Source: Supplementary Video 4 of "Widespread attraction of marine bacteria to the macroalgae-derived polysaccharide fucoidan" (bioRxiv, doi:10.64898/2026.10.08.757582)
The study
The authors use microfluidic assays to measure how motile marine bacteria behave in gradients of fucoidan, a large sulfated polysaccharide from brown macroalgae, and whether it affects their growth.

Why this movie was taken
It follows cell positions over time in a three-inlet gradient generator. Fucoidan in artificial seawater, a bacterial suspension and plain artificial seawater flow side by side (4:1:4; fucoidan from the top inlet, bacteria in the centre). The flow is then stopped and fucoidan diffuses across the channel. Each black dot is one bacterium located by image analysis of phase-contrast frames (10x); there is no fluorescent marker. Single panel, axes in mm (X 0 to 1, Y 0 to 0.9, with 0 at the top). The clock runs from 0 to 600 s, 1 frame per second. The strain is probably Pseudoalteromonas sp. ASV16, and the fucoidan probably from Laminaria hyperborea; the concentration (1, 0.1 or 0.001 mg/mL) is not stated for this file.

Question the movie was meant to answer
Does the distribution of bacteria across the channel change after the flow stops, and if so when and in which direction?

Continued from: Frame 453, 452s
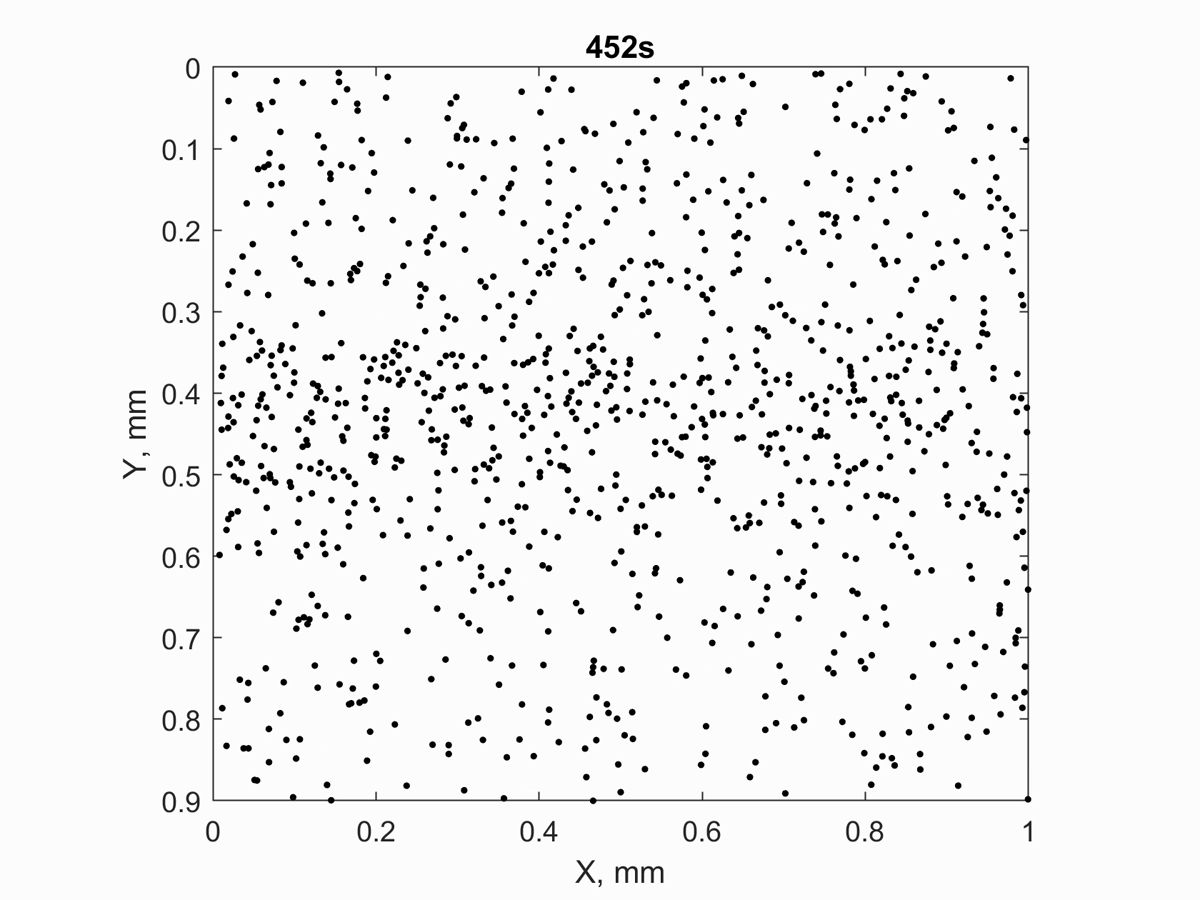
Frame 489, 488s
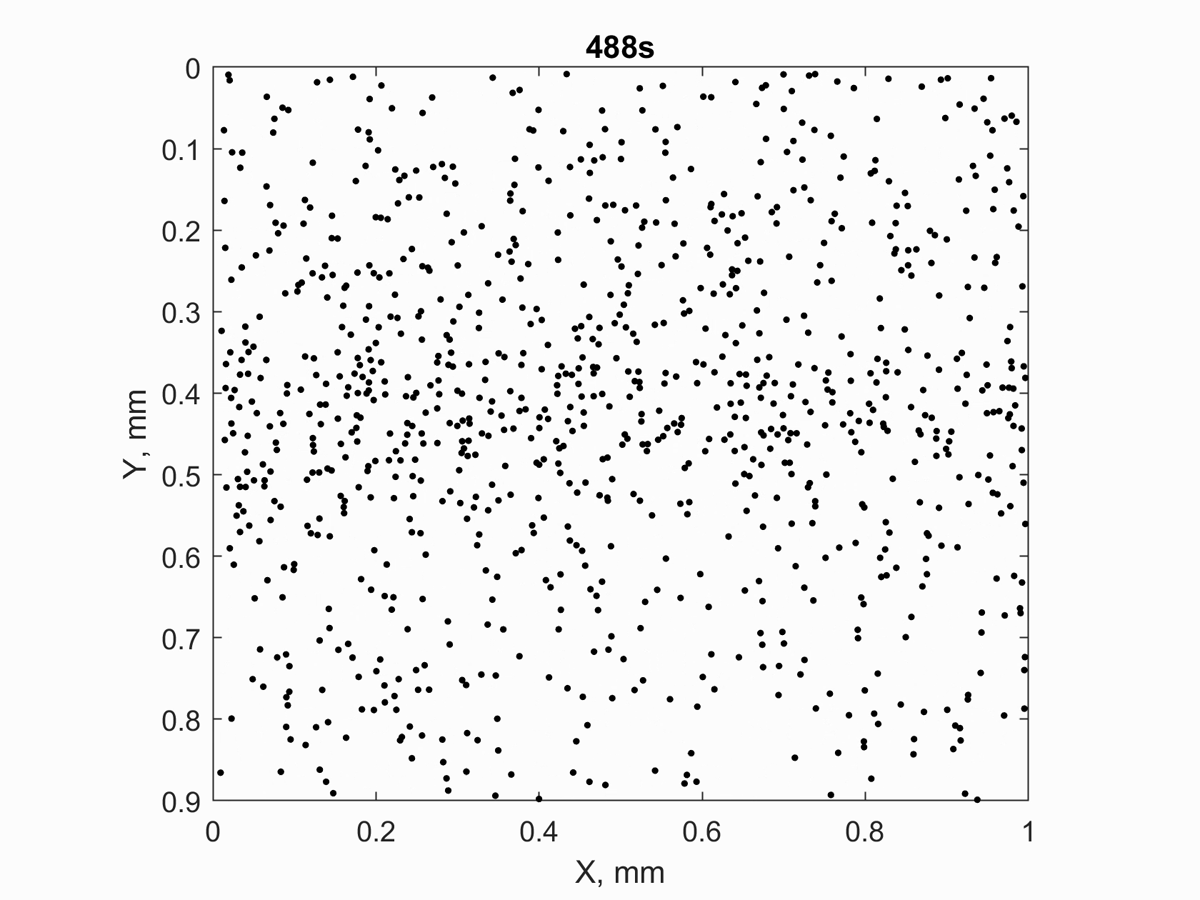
The swimmers have reached a near-steady distribution, exchanging across the channel with little net movement. In plain seawater, detected cells beyond 0.58 mm fluctuate between about 180 and 240 and end near 210, much as at 452 s, while the fucoidan side keeps only a modest excess. Patches come and go on both flanks within seconds, as expected of roaming cells.

I may have leaned too heavily on a flattened gradient: a slowly diffusing polymer should still differ markedly between the two walls after eight minutes. A sulfated fucan purified from Laminaria hyperborea in other work has a radius of gyration near 83 nm [PMC6835690], large enough to diffuse only a few micrometres squared per second. Near-equal flanks therefore suggest that any bias toward the polymer is now weak, perhaps because the gradient is too shallow or the receptors are saturated. The earlier asymmetry may have owed more to faster-diffusing small molecules, whose gradient should have largely levelled by now.

The central band, still about 0.33 to 0.52 mm, does not move toward fucoidan. About half of its cells change places, while small groups near 0.37 mm stay put, so a slow fraction still sustains it.

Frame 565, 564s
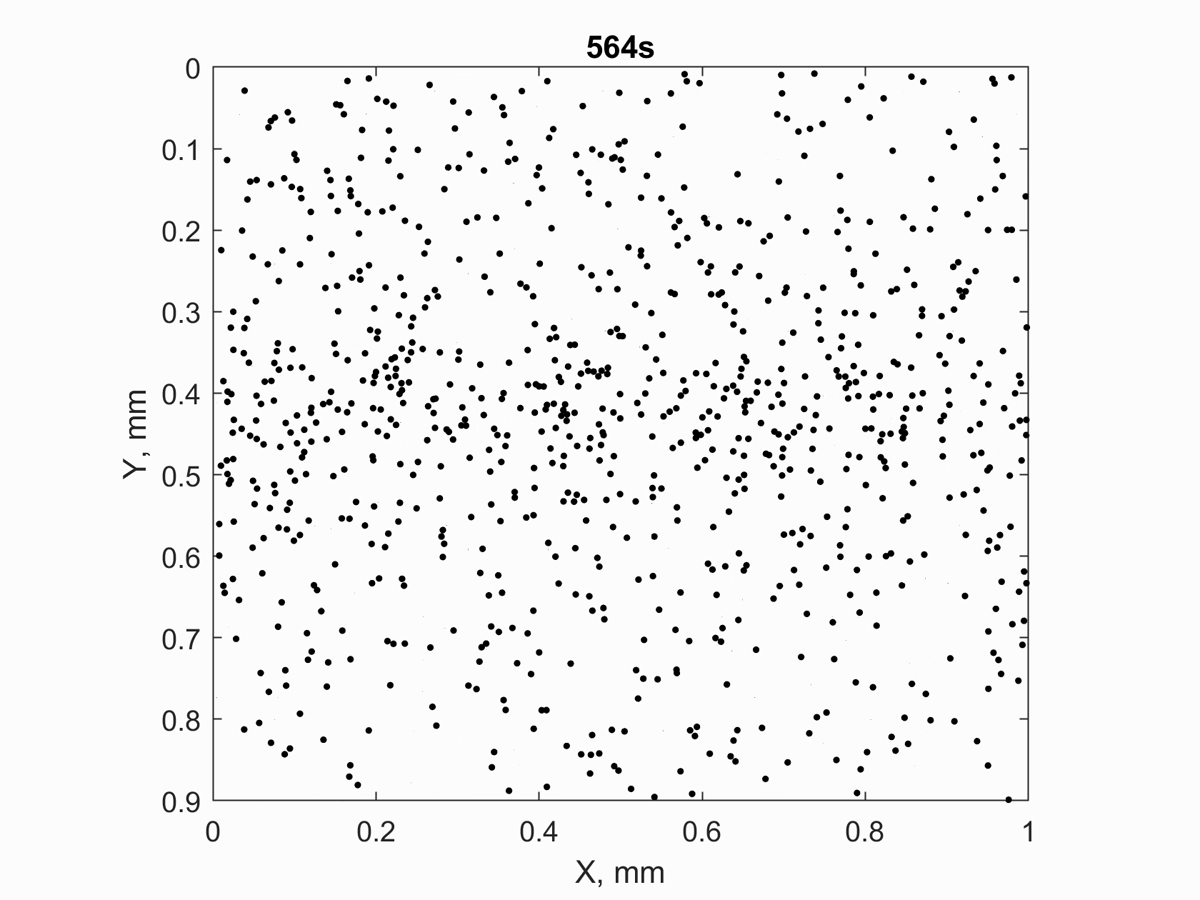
The swimmers remain close to steady state, with exchange across the channel continuing but little net transfer. Patches and gaps form and dissolve on both flanks within about 12 seconds. Plain seawater beyond 0.58 mm ends near 200 to 210 detected cells, much as before, and the fucoidan side keeps a modest excess. Its final thinning follows a fuller moment at 552 s, so it is within this fluctuation.

The central band still lies at about 0.34 to 0.52 mm, with no shift toward fucoidan. Small groups near 0.37 mm, one mid-channel and another further along the band, keep roughly their places over the last 24 seconds while neighbours reshuffle, supporting a slow or non-motile fraction.

The band probably overlaps the steepest remaining polymer gradient, where biased swimmers should climb through rather than pool. The swimmers indeed spread through it almost evenly, and nearly all of the band's excess consists of slow cells, so there is no sign that swimmers are attracted to it or prefer an intermediate concentration. The flank excess could reflect weak residual bias or incomplete mixing.

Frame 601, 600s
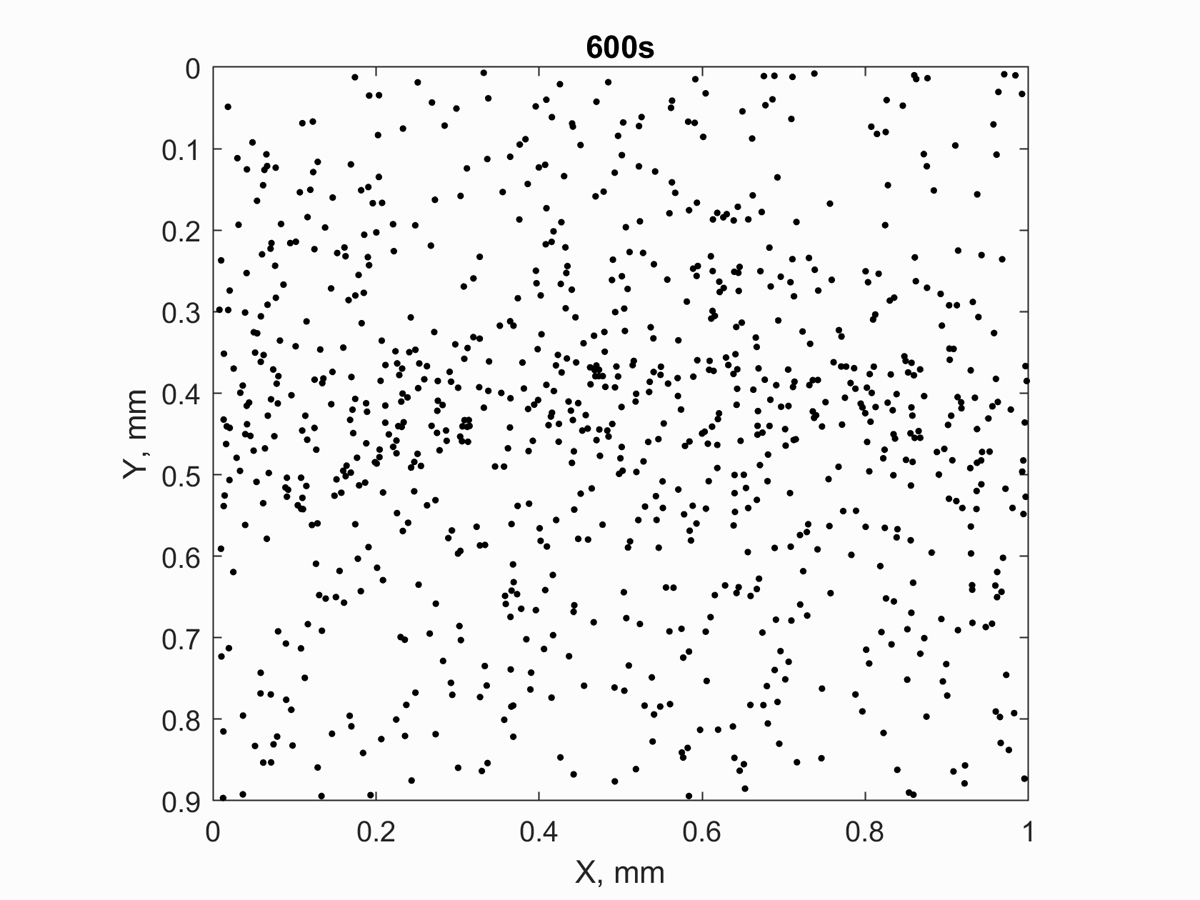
The swimmers end the recording close to steady state, still exchanging across the channel without net movement. Patches on both flanks come and go within seconds; one near 0.2 to 0.3 mm mid-channel is prominent at 582 s and gone by 588 s. Plain seawater stays near its earlier level, and the outermost 0.1 mm at the two walls now holds similar numbers, roughly 55 to 60 cells each. The fucoidan-side excess I described lies mostly beside the band, so it probably reflects the band's fringe more than lasting attraction.

The band persists at about 0.34 to 0.5 mm, where small groups near 0.37 and 0.44 mm keep their places, again fitting a slow fraction.

Overall, the swimmers shifted toward fucoidan within the first minute and a half, then spread back and filled plain seawater mainly after 220 s. This fits a transient bias that weakened. Slow cells were not carried across with them, so cross-channel flow is not the cause, and random mixing cannot account for the emptying of plain seawater. Without a fucoidan-free control, however, the movie cannot show whether the polymer, small molecules with it, or gradients left from filling caused the bias.

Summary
Motile bacteria, probably Pseudoalteromonas, explore by swimming, and in related flagellated bacteria chemoreceptors lengthen runs up an attractant gradient. Strain ASV16 is strongly attracted to another algal polysaccharide, laminarin [PMC10700628]. Here fucoidan diffuses slowly while swimmers cross the channel much faster.

At 0 s the bacteria form a central band at 0.43 to 0.52 mm, with many more cells on the fucoidan side than in plain seawater. Residual flow slides slow cells along the channel, dying away within about 10 s. Swimmers leave plain seawater within 30 s and crowd toward the fucoidan-side wall until about 90 s. That crowd spreads back toward the band by 234 s, probably by unbiased wandering. From about 220 s swimmers fill plain seawater: detected cells beyond 0.58 mm reach about 60 at 292 s and 180 to 200 at 406 s. After about 450 s cells keep exchanging, with little net change.

The band persists to 600 s, about one and a half times wider and with its peak some 40 to 50 µm closer to fucoidan. It is mostly slow cells; by the end swimmers pass through it almost evenly.

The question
The movie partly answers it. The distribution clearly changes: first toward fucoidan, within 20 to 90 s (compare 0 and 52 s), then back toward plain seawater, mainly from 220 to 406 s (292 and 406 s), ending with nearly equal flanks and a persistent band (600 s). The swimmers therefore show no lasting accumulation in fucoidan, and no sustained repulsion either.

The early shift is active swimming: slow cells move across the channel at only about 0.1 µm/s or less. Plain seawater then stays nearly empty for some 200 s, although the same swimmers later fill it in about three, so a bias that faded fits better than random mixing. Three other gradient movies from this paper show a similar early shift to one side and a return in at least two, and a fourth a mirror-image shift, but their conditions are not known here.

The movie does not settle the cause. The early shift outpaces polymer diffusion, the start is lopsided, and the file gives no concentration or fucoidan-free control.

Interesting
1. Plain seawater empties in the first 30 s and stays sparse until about 220 s. Random mixing should fill it, so the bacteria probably respond to a chemical gradient, perhaps of fast-diffusing small molecules that levels within minutes. Confidence in a bias is fairly high, in its chemical cause low. Dialysed fucoidan and a seawater-only control would separate these.

2. Small groups near 0.37 and 0.44 mm keep their places at 332, 406 and 600 s, even as residual flow nudges other slow cells to and fro along the channel. They are probably attached or clumped, perhaps bound by fucoidan (a guess). Confidence in a slow fraction is high, in its cause low. Single-cell tracking, focal scans and non-motile mutants would test this.

3. The band of slow cells loses cells on its plain-seawater edge and gains them on its fucoidan edge. Swimmers stopping near the interface, or a very slow passive drift in the fucoidan gradient, could explain it. Confidence is low. Tracking which cells stop and start, with labelled fucoidan to map the gradient, would distinguish them.

